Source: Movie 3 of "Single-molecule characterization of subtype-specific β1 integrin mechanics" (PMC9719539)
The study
The authors seed BJ-5ta cells (hTERT-immortalized human foreskin fibroblasts) on passivated glass carrying integrin ligands on DNA tethers that rupture above a set tension (12 to 54 pN), and ask how much force single integrin-ligand bonds must withstand for cells to adhere and spread.

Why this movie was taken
The text cites it with the test of RGD-peptide tethers of different tension tolerance. The exact tether is not stated in the frames or caption. The lower row is labelled "+9EG7 Fab"; the upper row has no such label and is presumably without Fab. The main text does not mention 9EG7; it is generally known as an antibody to β1 integrin that favours its extended form. Left panels look like differential interference contrast (cell shape) and right panels like reflection interference contrast (dark where the membrane is close to the glass), though neither is labelled. No fluorescent marker is indicated. Printed clock 0 to 49 min, about 1 min per frame. Scale bar length not stated.

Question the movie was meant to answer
How do cell shape and close contact with the surface change over time on this substrate, and does adding 9EG7 Fab make any difference?

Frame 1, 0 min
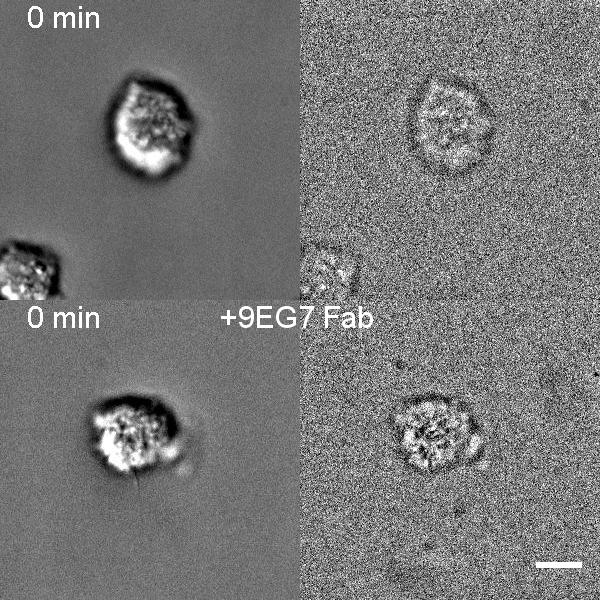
These human foreskin fibroblasts have just met a surface where almost the only available grip is an integrin ligand, probably an RGD peptide, hung on a DNA tether that breaks above a set tension. Fibroblasts normally spread in a loop: integrins, including αvβ3 and α5β1, bind ligand, talin and kindlin link them to actin, actin polymerisation pushes the membrane outward, and myosin pulls back on the bonds. Here, any bond loaded beyond the tether's limit loses its ligand for good, so spreading requires adhesions that stay below that limit or share the load. The 9EG7 antibody stabilises extended β1 integrin, and in force-clamp work it moved the α5β1-fibronectin bond's long-lived range to lower forces [PMC9679427]; its Fab therefore asks whether shifting β1 conformation changes the outcome.

At the start, the cells in both conditions are still round, thick and granular, as expected of freshly detached fibroblasts, with no flat lamella or broad dark zone of close contact. Their undersides already differ: small dark spots lie under the Fab-treated cell, while the fully visible cell without Fab has none, so the treated cell is probably closer to the glass already. It also carries small rounded protrusions on one side, probably blebs, and a fine thread that could be a filopodium. Earlier landing would explain this head start as well as the Fab would, with one cell fully in view per condition.

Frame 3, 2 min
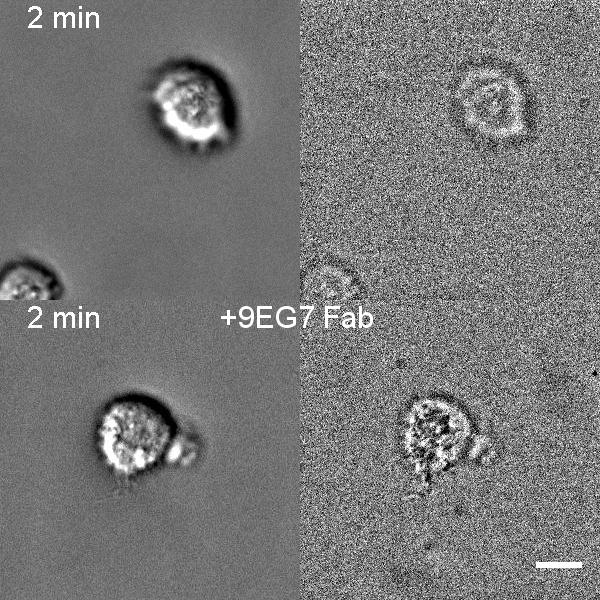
The cell without Fab has not yet gained a firm hold. It stays round and compact but slides or rolls about half its own diameter, mostly in the second minute, while fixed specks on the glass stay put and its neighbour shifts a different way. Fibroblasts crawl far more slowly, so this is probably passive drift of a cell held by few or no bonds, and its underside still lacks dark, close-contact patches. Too few ligands engaged so far, or tethers already broken, would both explain this.

The Fab-treated cell holds its place and starts probing. Fine threads, probably filopodia, extend from its lower margin, and the interference view shows dark patches under the body and along this growing extension, suggesting local contact with the surface. Integrins there are probably beginning to bind ligand, though no lamella has formed. The rounded protrusions persist beside it as a distinct cluster. Extended β1 could help this early capture, but chance differences in landing time would look the same.

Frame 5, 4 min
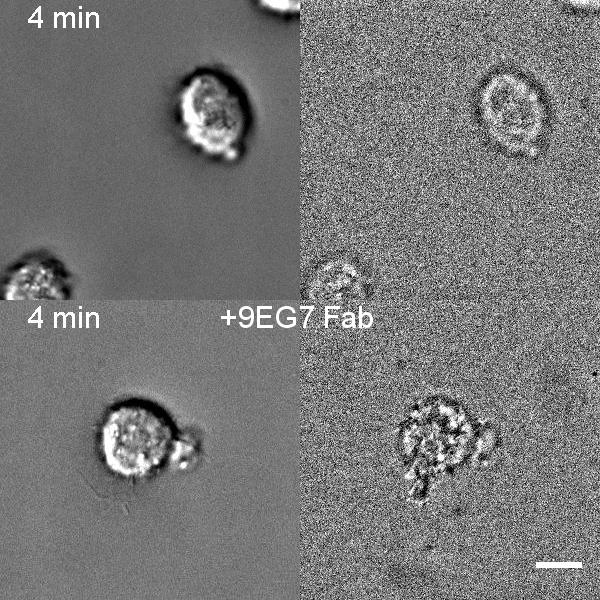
The fibroblast without Fab is still not held in place: it keeps shifting, by about a third of its width over these two minutes, changing direction along the way. Its profile turns more oval and a small knob, probably a bleb or an edge brought into view by rolling, appears at one end by 3 min and persists. Its underside still lacks the dark patches of close contact. The neighbour also shifts, and another cell has come into view, which fits loosely held cells moving passively.

The Fab-treated cell stays put and enlarges its foothold. Fine threads now reach farther from its lower margin, with a faint curved line between them that might be the edge of a very thin membrane sheet. In the interference view, the narrow extension has broadened into a patchy lobe by 4 min, suggesting that actin-driven protrusion is creating more places for integrins to bind. The main body remains round, so this is local probing rather than whole-cell spreading, and a Fab effect remains unproven.

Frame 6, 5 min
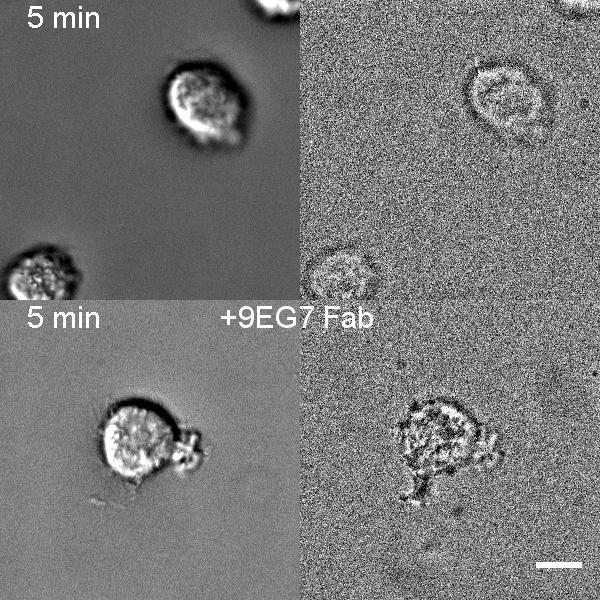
The fibroblast without Fab still has not locked onto the ligand: it shifts by about a fifth of its width in this minute, while its neighbour moves a somewhat different way. Its outline broadens, but the small knob at its end turns blurred and less distinct, so the cell is probably tilting or rolling rather than spreading. Its underside remains pale, without dark contact patches. Any integrin bonds it forms are probably too few or too short-lived to stop this motion.

The Fab-treated cell remains anchored and reworks its foothold. Its first extension now looks like a darker stalk ending in a splayed tip, suggesting closer contact along its length, and short spikes, probably filopodia, are visible around more of the body's edge. Actin-driven probing therefore seems to be spreading around the perimeter. The side cluster rearranges into smaller lobes, as active blebs would. The body is still round with no broad lamella, so protrusion has probably not yet overcome the cortical tension that rounds the cell; tension itself is not imaged.

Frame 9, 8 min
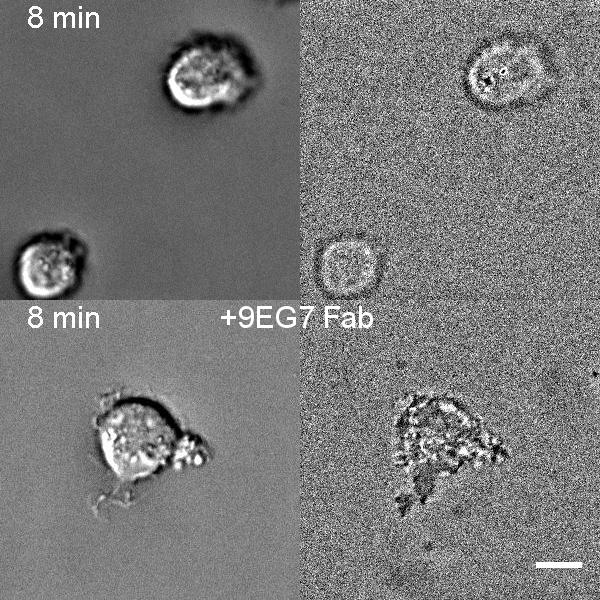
The Fab-treated fibroblast is moving from thread-like probing toward early, uneven spreading. Its first foothold widens at 6 min, lengthens at 7 min and forks into two dark-tipped lobes by 8 min. A curved edge now connects these lobes to the body, which supports the earlier guess of a thin membrane sheet. Lacy membrane also appears on the opposite margin, and dark spots reach the tip of the side cluster, so that cluster is probably touching the glass rather than only blebbing. The body is less round, as if actin-driven protrusion and new integrin bonds are starting to pull it out between these sites.

The cell without Fab is still rounded, but it is slowing: it shifts by about a fifth of its width in the first minute and about a tenth in each of the next two. Small dark spots gather under one end from 7 min and form a distinct cluster at 8, possibly its first close contact and a first weak restraint, though granules near the membrane could look similar. The gap between conditions is widening, but with so few cells it may reflect different landing times.

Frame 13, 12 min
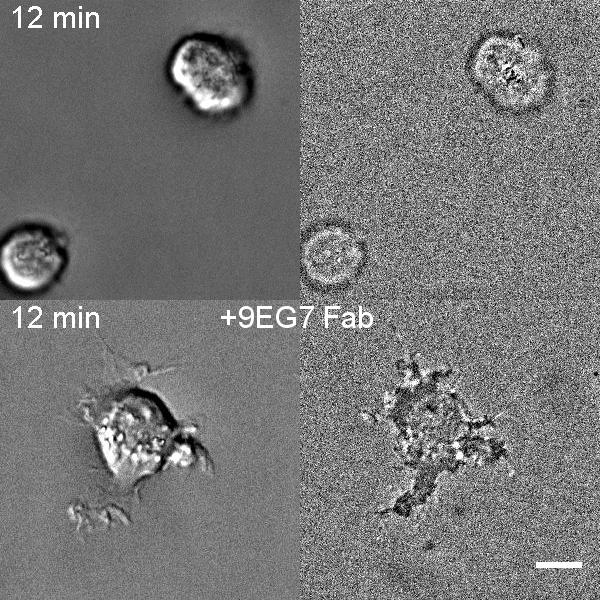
The Fab-treated fibroblast now spreads through several separate arms. Fine threads rise from the margin opposite its first foothold at 9 min and lengthen by 10 min; dark, branched contacts appear beneath this region by 11-12 min. Filopodia are thus probably scouting for ligand, and membrane follows where integrins hold. The first foothold consolidates into a more continuous dark stalk, and ruffle-like folds gather at its tip. The bleb-like side cluster gives way partly to thin flaps and spikes, suggesting a shift toward actin-driven protrusion. The still-thick body tapers toward the stalk, as if under tension, so its bonds are collectively holding for now. Its footprint near the glass has nearly doubled since the start.

The main cell without Fab also begins to probe: a short, striped trace crosses its margin at 10 min, probably a filopodium close to the glass, and only short remnants are left by 12. The cell mostly turns in place, swinging its long axis by roughly 60 degrees with almost no net movement, so something weak may be holding it. The dark cluster noted at 8 min moves over the glass toward the cell's centre and keeps changing shape, so it was probably not a fixed first adhesion; contacts that turn over, or granules, fit better. The neighbour drifts about a third of its width, fastest in the last minute.

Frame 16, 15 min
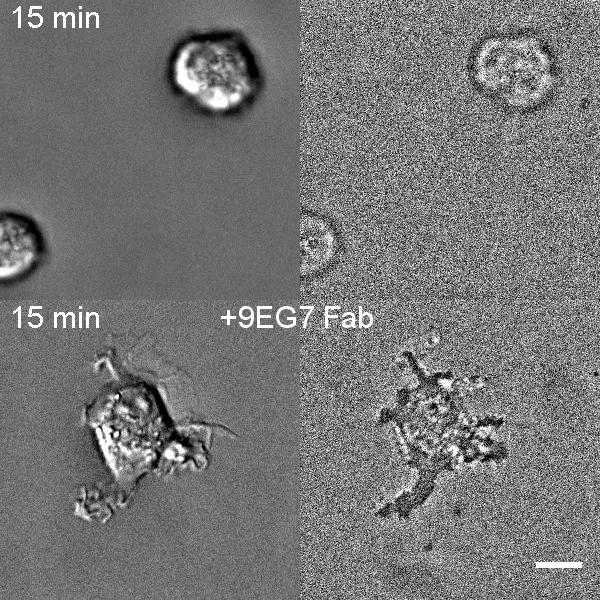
The Fab-treated fibroblast is strengthening a few separate footholds instead of spreading evenly. Opposite the first foothold, the branched contacts resolve into a narrow dark arm by 15 min, so some filopodial probing has probably matured into a longer-lived attachment. The first foothold stays continuously dark and broadens slightly, while its tip keeps reshaping into ruffles. The thick body grows more angular, with straighter sides between arms, as expected if actomyosin pulls against anchored points; enough bonds survive that load to hold the cell. A faint, curved veil also appears between the new arm and the side cluster by 15 min. It lacks a matching dark zone below, so it is probably thin membrane not yet closely attached.

Without Fab, the neighbour drifts about 40% of its width and partly leaves view, fastest in the last minute. The main cell shifts little and becomes rounder; its dark cluster persists to 14 min but is gone at 15, further weakening the case for a stable adhesion.

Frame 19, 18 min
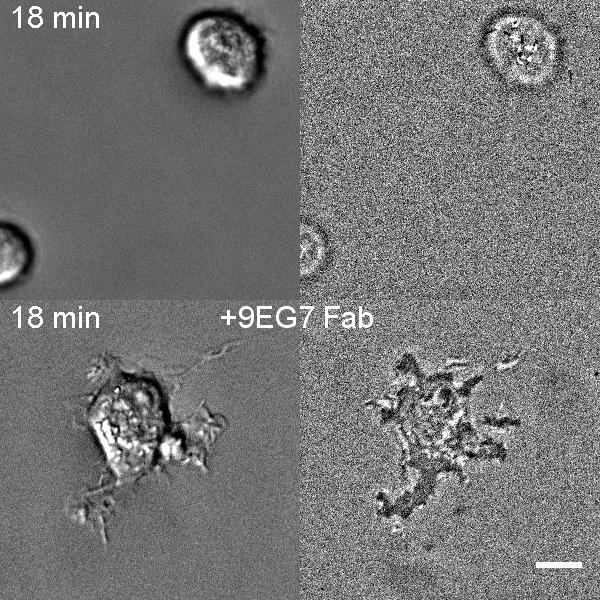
The Fab-treated fibroblast keeps testing new ground while holding its established footholds. The curved veil seen at 15 min is largely gone by 16, which supports the view that it never attached closely. From the same shoulder, a thin thread, probably a filopodium, extends to about a body width, most of it by 17 min. Its interference trace is broken and partly bright at 18 min, so much of it is probably still above the glass. The side cluster flattens into a spiky flap over dark finger-like contacts, and the first foothold's dark zone widens where it joins the body. The opposite arm becomes stubbier and broader. Integrin bonds are probably accumulating at several sites, but the body stays thick, so no broad lamella has formed.

Without Fab, the main cell drifts about a quarter of its width and stays rounded, while its neighbour moves roughly the opposite way. Small specks beneath the main cell change from minute to minute, with no lasting close contact.

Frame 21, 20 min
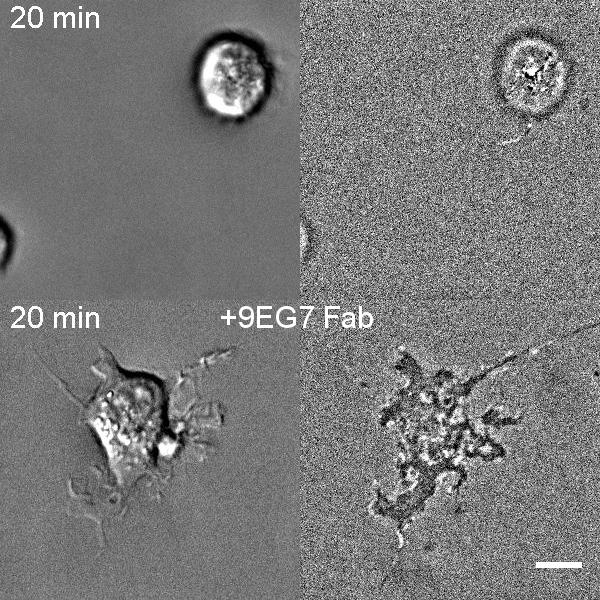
The fibroblast without Fab now makes its longest probes so far, but these contacts do not hold. In the interference view, a short dark line beside it lengthens into a thin thread by 19 min, and a second appears on another side; these are probably filopodia near the glass. By 20 min the first is gone, and the thread on the second side is curved and mostly bright, so it is probably lifted or loosely attached. The cell meanwhile drifts about a third of its width and rounds up, while fine dark and bright spots become prominent under its centre, perhaps many brief contacts. Tether rupture or weak binding could explain the failure to anchor firmly, so lack of probing alone no longer can. Its neighbour has nearly left view.

The Fab-treated cell appears to convert its long filopodium into a foothold: the broken trace becomes longer and nearly continuous by 19 min, then straighter and darker near the body, suggesting closer contact under tension. Another filopodium grows from the opposite shoulder, without a clear interference trace, so it probably remains above the glass. A third thread advances from the first foothold's tip; its trace is bright and broken at 20 min, so it too is probably only starting to touch down. The older footholds persist while their edges keep ruffling.

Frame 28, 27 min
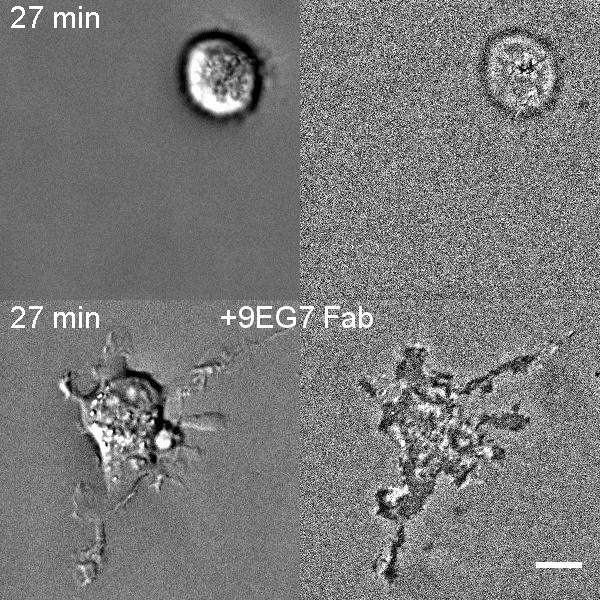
The Fab-treated fibroblast is turning filopodia into working arms. The long filopodium's dark trace fills in, mostly by 24 min, and widens about threefold into a jagged band with small ruffles along it, though gaps remain. Actin-driven membrane is probably spreading sideways from a track that integrins already hold, which strengthens the foothold reading. In spreading rat fibroblasts, adhesions along filopodia likewise matured only where the nearby membrane cycled forward and back [PMC4167701]. The first foothold repeats this sequence: the thread from its tip reaches full length by about 21 min, then darkens and thickens into a narrow contact by 27. Behind it, a bright patch opens within the older contact at 27 min, suggesting that membrane lifted locally as bonds or tethers failed. The filopodium at the opposite shoulder gives way to a curled flap, with only a short, dark contact nearby. The body remains thick, so attachment is still by arms rather than a broad lamella.

The cell without Fab shows a thread near the glass from 21 to 23 min, with its dark tip almost fixed over the last minute, but it is gone by 24. Short spikes then fringe its margin. The cell stays round and wanders back and forth within about a quarter of its width, with fine spots under its centre that change every minute. Many weak, short-lived bonds are probably holding it loosely in place without letting it spread.

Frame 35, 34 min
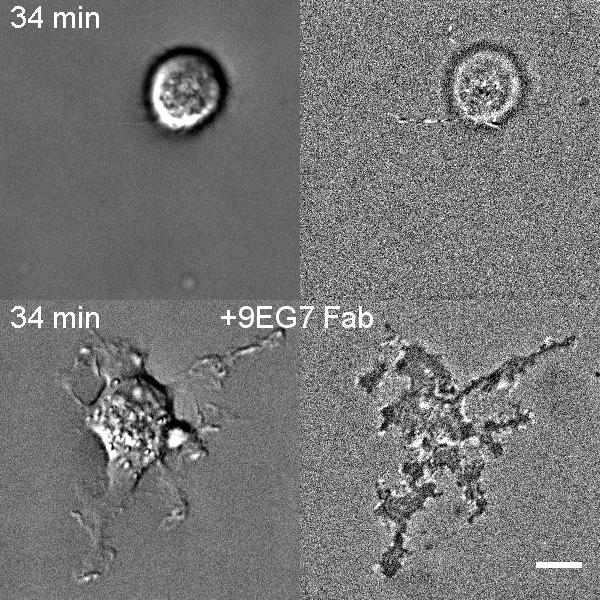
The Fab-treated fibroblast is now joining separate footholds into wider contact and adding another arm. Between the side cluster and first foothold, a thin process emerges by 30 min and lengthens by 32, with dark contact along it and ruffles at its tip. By 33-34 min, the dark zone of the opposite arm broadens into a band reaching the long arm's root, so membrane is probably filling in between anchored sites. The long arm's own track is unbroken by 29 min. The bright patch in the first foothold darkens again by 29 min, and a second one opens beside its narrow outer contact at 29 and closes by 30. This lifting was therefore reversible: enough ligand probably remained, although closeness alone does not prove rebinding. By 34 min, bright gaps break up the contact nearer the body, so attachment there is still being remodelled.

Without Fab, the cell stays round and nearly still until 32 min, then shifts about half its width by 34. This ends some 25 min of wandering around one place, so its loose restraint is probably giving way. A thread, probably a filopodium, lengthens ahead of it to nearly a body width. Its tip advances as the cell moves, and its alternating bright and dark trace suggests varying height, so it is unlikely to be a firm anchor reeling the cell in.

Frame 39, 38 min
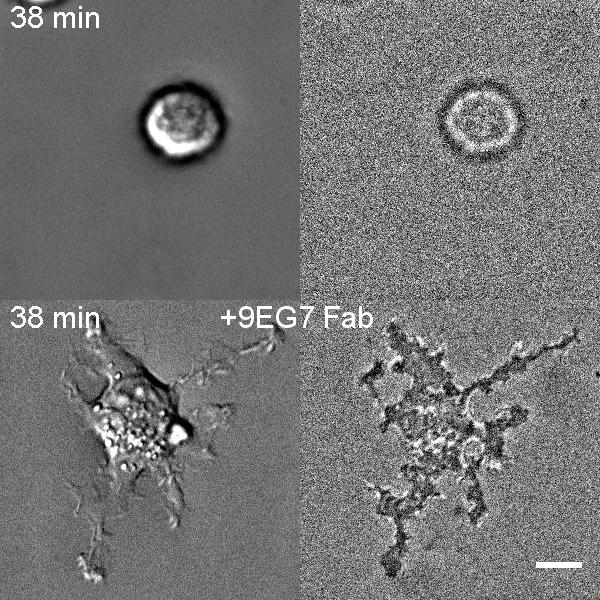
The Fab-treated fibroblast is redistributing its load among existing footholds. The arm opposite the first foothold lengthens, mostly by 36 min, and a straight edge then joins its tip to the body, as expected of a cortex under tension; the dark contact beneath reaches the tip. Meanwhile the thick taper toward the first foothold recedes, leaving thin membrane there, yet close contact persists, so adhesion holds even where the body pulls away. A faint sheet between the long arm and side cluster appears at 35 min and collapses by 36, while the long arm keeps its tip and slims to a narrow dark track. Membrane thus probably persists only where integrins hold it. Near the side cluster's root, a bright-rimmed gap shrinks by 38 min as contact closes around it.

Without Fab, the cell loses its remaining grip. The fine spots under its centre and its long thread are both gone by 35 min, and it then jumps about 40% of its width in one minute and keeps moving. The spots had lasted, with changes, through the period when the cell stayed near one place, so they were probably weak contacts, and their bonds or tethers have now failed; the cell rising slightly off the glass would look the same. A brief thread-like trace at 37 min also vanishes, so this probing again leaves no lasting hold.

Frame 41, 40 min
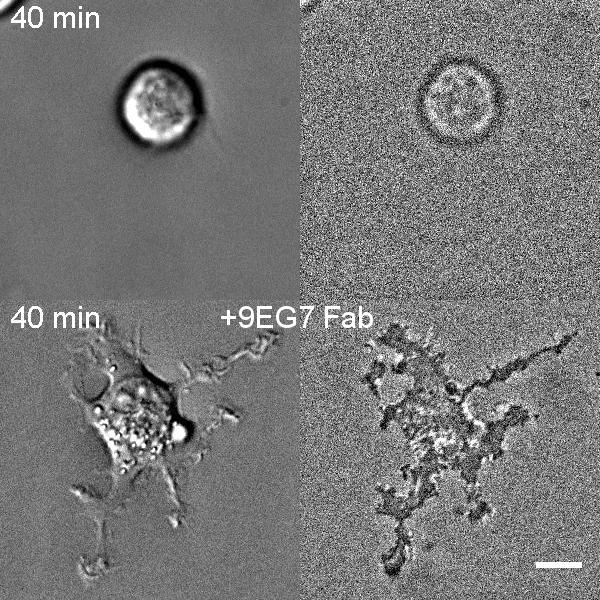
The Fab-treated fibroblast is consolidating contact near its body while still pulling on its outer arms. The bright-rimmed gap at the side cluster's root becomes speckled at 39 min and is replaced by dark contact at 40, which now joins the side cluster to the base of the neighbouring process. Membrane is thus settling onto the glass between anchored sites, probably helped by new integrin bonds that spread the load. Farther out, that process slims to a thin strand with a broken contact trace, although its tip holds, and the first foothold's tip opens a bright interior, a sign of local lifting. The body's thick taper shortens along the arm opposite, yet dark contact there broadens, so adhesion again outlasts the retreating cell body.

Without Fab, the cell moves about a third of its width by 39 min, then slows. A fine thread trails opposite this movement and is faint at 40, without a clear interference trace. It could be a filopodium or a membrane tether, but one firm enough to anchor the cell seems unlikely.

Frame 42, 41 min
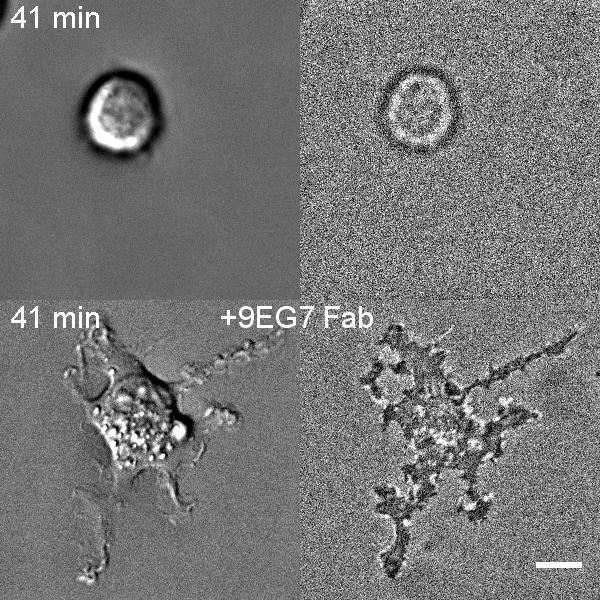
The fibroblast without Fab again fails to hold. It moves about half its width in this one minute, faster than just before, and the fine thread that trailed behind it is no longer visible, leaving only a small nub at that margin. This supports the view that the thread was not a firm anchor; whether it retracted, detached or left focus is unclear. The cell stays round, without a lasting dark zone beneath it.

The Fab-treated cell keeps its overall foothold while individual contacts turn over. The bright interior in the first foothold's tip closes into dark contact, so this lifting was also brief and reversible. Meanwhile bright patches open at the tip of the neighbouring process and along the side cluster's edge, where flaps have bunched into lumpy ruffles. Local bonds are probably failing and re-forming as actin reshapes the margins. The long arm's straight, dark track persists, so load can probably shift among several sites without the cell letting go.

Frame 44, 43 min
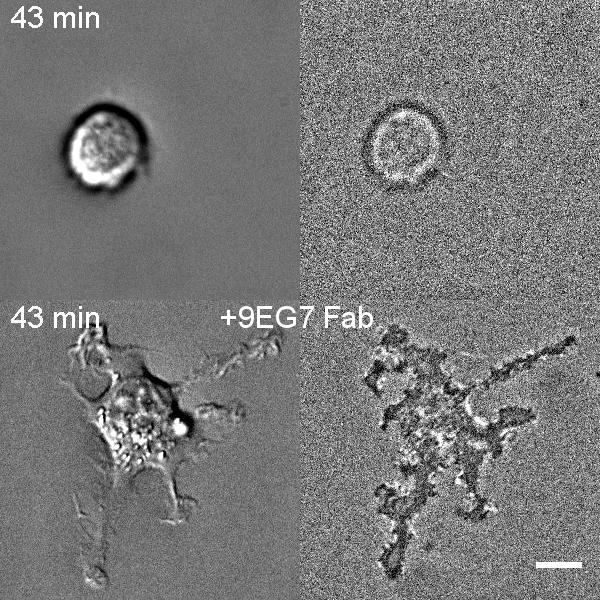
The Fab-treated fibroblast keeps pulling on the free edge between two arms while both stay attached. A concave, bright-edged gap has separated the long arm's root from the side cluster for several minutes; its bright arc thickens at 42-43 min, most at the side cluster's root. Membrane along this edge has probably lifted or bulked up a little, as expected of an unattached edge held taut between two adhesions, and the dark contact beside it is hardly reduced. The side cluster's tip meanwhile fills into a darker, paddle-shaped contact, so its outer hold survives. The process beside the first foothold straightens into a stalk with a splayed tip, as expected under tension. The long arm's dark track persists with little change in length. Fine threads near its root give way to a thin flap with faint interference bands, probably membrane still above the glass.

Without Fab, the cell shifts about a fifth of its width by 42 min, then about 40% in a new direction. A dark spot beneath it at 42 is gone by 43, when a short thread, possibly a filopodium, shows near the glass. Probing continues without anchorage.

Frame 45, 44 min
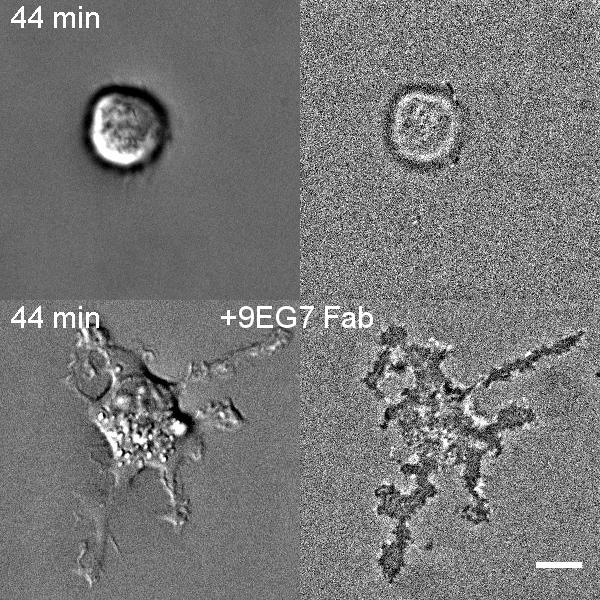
The Fab-treated fibroblast keeps its arms anchored while unsupported membrane comes and goes. The thin flap beside the long arm's root loses its faint interference bands, leaving a small curl at the body's edge, which supports the view that it never attached closely. The long arm's tip instead advances slightly along its dark track. At the process beside the first foothold, the splayed tip gathers into a compact dark contact, and the contact along the stalk looks more continuous, so local adhesion is probably being rebuilt there. The first foothold's tip broadens as its rounded ruffle opens into a flap. The bright edge between the long arm and the side cluster becomes a broader, continuous crescent, so this unattached membrane probably lifts or thickens further while the contacts at both its ends hold.

Without Fab, the cell moves about a third of its width in this minute. Its short thread is gone, leaving only small dark spots at the rim, so this probe also failed to anchor it.

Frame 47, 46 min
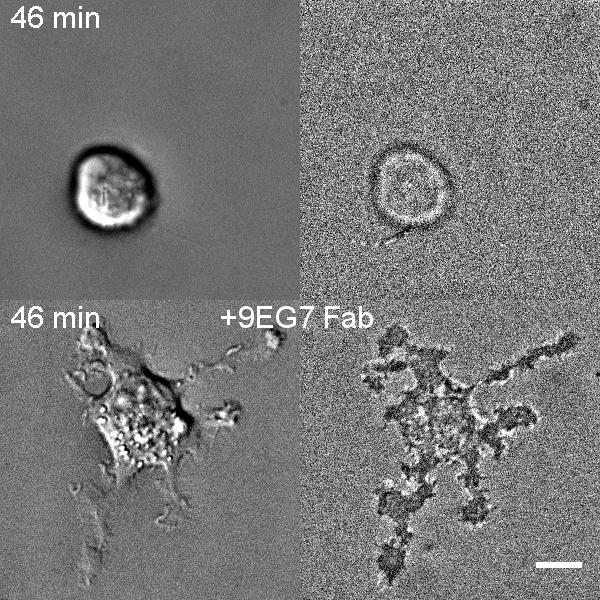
The Fab-treated fibroblast draws membrane inward while keeping its outer attachments. The long arm retracts slightly and its tip bunches into a compact knob at 46 min, probably as actin retrograde flow and contraction gather membrane, yet the dark track beneath survives. At the arm opposite the first foothold, a flap swings outward at 45 min and collapses by 46, and the looped contact beside it breaks into patches, so local bonds or tethers probably fail there. Bright gaps also open between body and first foothold, while its tip remains in close contact. The side cluster's tip lifts partly at 45 min and settles again by 46, another reversible loss.

Without Fab, the cell moves about a third of its width, then nearly half. A broken, thread-like trace appears ahead at 45 min; by 46 it is shorter and darker, and its tip has moved less than the body. This filopodium may be briefly held and pulling, but a cell drifting over it would look similar.

